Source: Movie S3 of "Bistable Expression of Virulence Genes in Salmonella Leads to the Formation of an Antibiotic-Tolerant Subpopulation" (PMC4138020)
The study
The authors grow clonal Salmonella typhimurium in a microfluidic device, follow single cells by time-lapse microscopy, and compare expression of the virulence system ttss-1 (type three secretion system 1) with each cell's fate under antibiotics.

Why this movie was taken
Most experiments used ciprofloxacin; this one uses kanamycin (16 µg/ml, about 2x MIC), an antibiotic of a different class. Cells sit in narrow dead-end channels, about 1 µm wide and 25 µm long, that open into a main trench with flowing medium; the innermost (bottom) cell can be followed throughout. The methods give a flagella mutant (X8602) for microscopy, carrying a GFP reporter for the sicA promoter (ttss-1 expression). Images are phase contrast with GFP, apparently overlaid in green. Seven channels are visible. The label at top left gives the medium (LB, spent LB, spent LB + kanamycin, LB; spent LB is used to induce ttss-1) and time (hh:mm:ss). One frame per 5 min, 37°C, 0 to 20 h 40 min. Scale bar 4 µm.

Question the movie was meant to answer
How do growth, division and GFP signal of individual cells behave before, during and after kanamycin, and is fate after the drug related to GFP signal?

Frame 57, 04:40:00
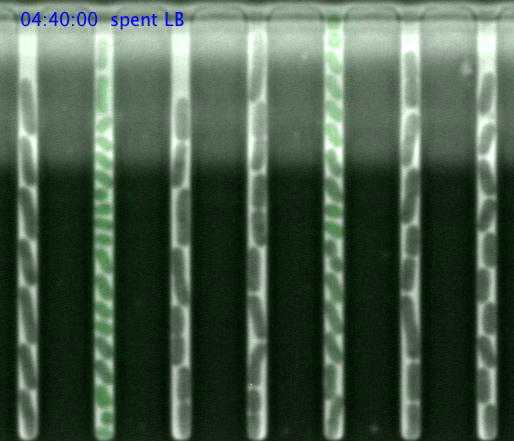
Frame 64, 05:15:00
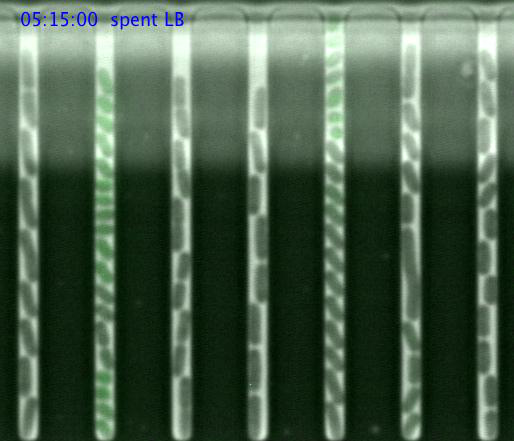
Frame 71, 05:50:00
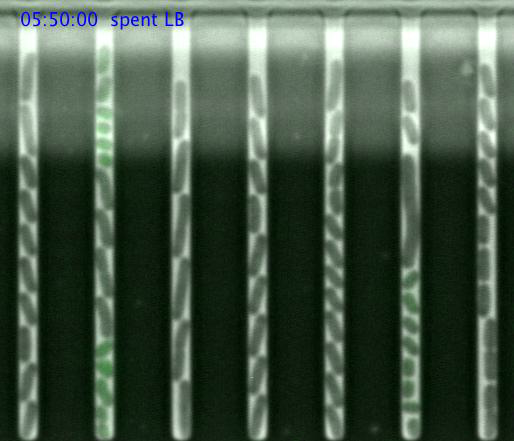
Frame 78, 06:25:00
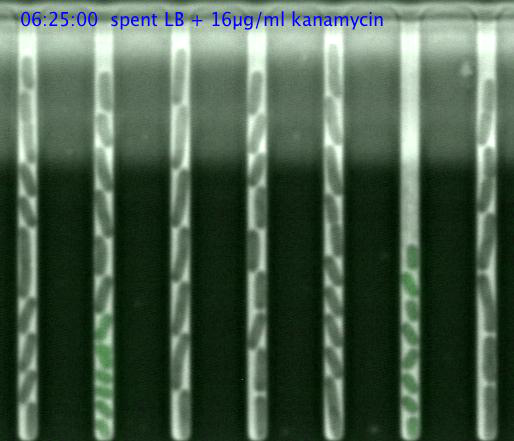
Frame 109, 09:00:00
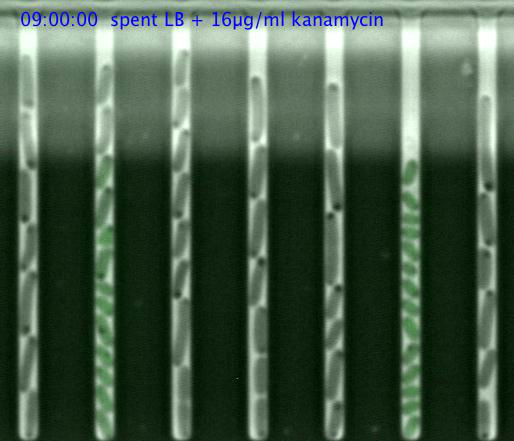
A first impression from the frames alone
Expressing lineages revert in the medium meant to induce ttss-1, and the reverted cells lose protection within about an hour. Seen: between 04:40 and 05:50, in spent LB, inner cells of both long-term expressing lineages lengthen, fade and outgrow brighter relatives. The fifth channel reaches the GFP-negative level before kanamycin at 05:55. Reverted cells in both channels then arrest, acquire spots and never regrow. In the mixed channel their bright relatives sit next to them and survive. This is a near-internal control for ancestry, channel and drug supply. Established: spent LB is used to induce ttss-1. Inference: reversion coincides with recovery from the spent-LB stall, so growth resumption may itself flip the switch off, and protection follows current physiology with little memory.

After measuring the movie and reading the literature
Virulence-expressing Salmonella switch off and lose drug protection
In three of three bacterial lineages already making a virulence marker when the medium changed, some cells stopped making it, grew at about the normal fast rate and were not seen to recover from the antibiotic; in the one channel where still-marked neighbours lay beside them, innermost marked neighbours survived.

Not tested: what causes the switching, whether ttss-1 itself (rather than its plasmid reporter) is off, and how long protection outlasts it. The one trigger test available went against the reader's idea.

Cells that express the ttss-1 virulence system grow slowly and tend to survive antibiotics. The reader noticed expressing lineages that went dark in the inducing medium and then arrested. This is real: 3 of 3 lineages already positive at the medium change contain a reversion before drug (S3 channels 2 and 5, S1 channel 3).

In S3 channel 2 a single cell stops making GFP at about 04:00. Over about 110 minutes its clone enlarges fivefold while mean GFP falls from 25 to 6 and total GFP stays roughly constant, rising somewhat at the end. That is mainly dilution. Relatives just below hold at 27-31 in the same frames, which excludes bleaching and scaling. The clone grows at about 1.3 doublings per hour against 0.74. Channel 5, already a mosaic, falls to the negative level before kanamycin and grows at 1.8-1.9, like never-expressing channels.

No reverted clone (0 of 3) was seen to resume growth. Only channel 5 is measured to the end, static while channels 2 and 6 regrow. Reverted cells of channel 2 are pushed out by survivors. S1 channel 3 shows no regrowth in viewed frames. The side-by-side comparison with living expressers exists in 1 channel only, and some expressers there also get spots.

The suggested trigger is disfavoured. In S3 both shut-offs do coincide with recovery from the stall. But most channel-2 cells recovered without switching; in S1 the innermost cells begin dimming half an hour before spent LB; another group fades in LB. Stochastic, heritable off-switching is the simplest account, inferred rather than shown; plasmid loss is less likely. 'Within about an hour' is unsupported: the delay in S3 is about 1 h 50 min.

The source text, as far as read and searched, does not discuss off-switching, but Fig. S4 plots bottom cells that start GFP-high, fade and die, and its growth-rate argument predicts the outcome. Sturm 2011, with the same reporter and spent medium, saw two micro colonies dim and called off-switching insubstantial; a 2021 study saw ON cells switch OFF around growth resumption. What remains new is the drug fate of recent reverters beside expressing relatives, a neat but small natural control.

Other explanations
(1) Growth resumption switches ttss-1 off, about 10%. For: S3 timing. Against: S1 timing, non-reverting neighbours. A weaker form, faster growth diluting the activator, is not excluded; it is not separable here because growth and GFP change together. 
(2) Loss of the psicA-gfp plasmid, about 7%. For: smooth dilution; no antibiotic selection is stated for the on-chip medium. Against: growth rises to about the negative rate and protection goes, which reporter loss alone should not do, although GFP burden costs some growth. No test of plasmid content possible. 
(3) hilD-type mutation, about 2%: too rare for 3 of 3 lineages; not sequenced. 
(4) Bleaching, focus, flicker, scaling, below 1%: bright cells nearby in the same frames hold 27-31. 
(5) Entry of a negative cell from the trench, below 1%: dim cells arise deep in the channel and intermediate values are followed.

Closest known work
PMC3145796 (Sturm 2011; passages opened), nearest: same psicA-gfp reporter, spent medium, time-lapse, slow TTSS-1+ cells; 'only two micro colonies showed a decrease in fluorescence as expected for off-switching', called not substantial. Differs: agar pads, no antibiotic, no follow-up of reverted cells. 
PMC7909444 (2021; passages opened): SPI-1 ON cells switch OFF around growth resumption, 'after a few rounds of division'. Differs: agar pad, no drug. 
PMC4138020 (source; opened): expression and growth at drug predict fate. Differs: reversion not discussed. 
PMC6173691 (passages opened): ON/OFF lineages, no drug-fate test. 
Left as new: drug fate of recent reverters, with still-expressing relatives alongside in one channel.

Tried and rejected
AGAINST my reading or its precision: channel-2 clone total GFP rises to 9,900 at f70 and its GFP lingers at 4-6; S3 shut-offs coincide with growth restart, favouring the trigger; the reverting channels barely share the stall (channel 5 0.8 dbl/h at f38-45 against about 0 in negatives; S1 channel 3 0.94-1.0 at f34-36 against 0.07-1.0), which I cannot explain; channel 5 autocorrelation is only 0.54-0.61 at f85-190, within the dead-channel range at most times but not fully static; some expressers get spots. 
TECHNICAL: first segmentation gave nothing, rewritten. The uniform-stretch growth model is poor in mixed channel 2, so hand-bounded areas were used; isolated jumps in dead channel 3 are not growth. An earlier wording that off-switching is commoner than reported in 2011 was dropped: 3 lineages cannot give a rate.

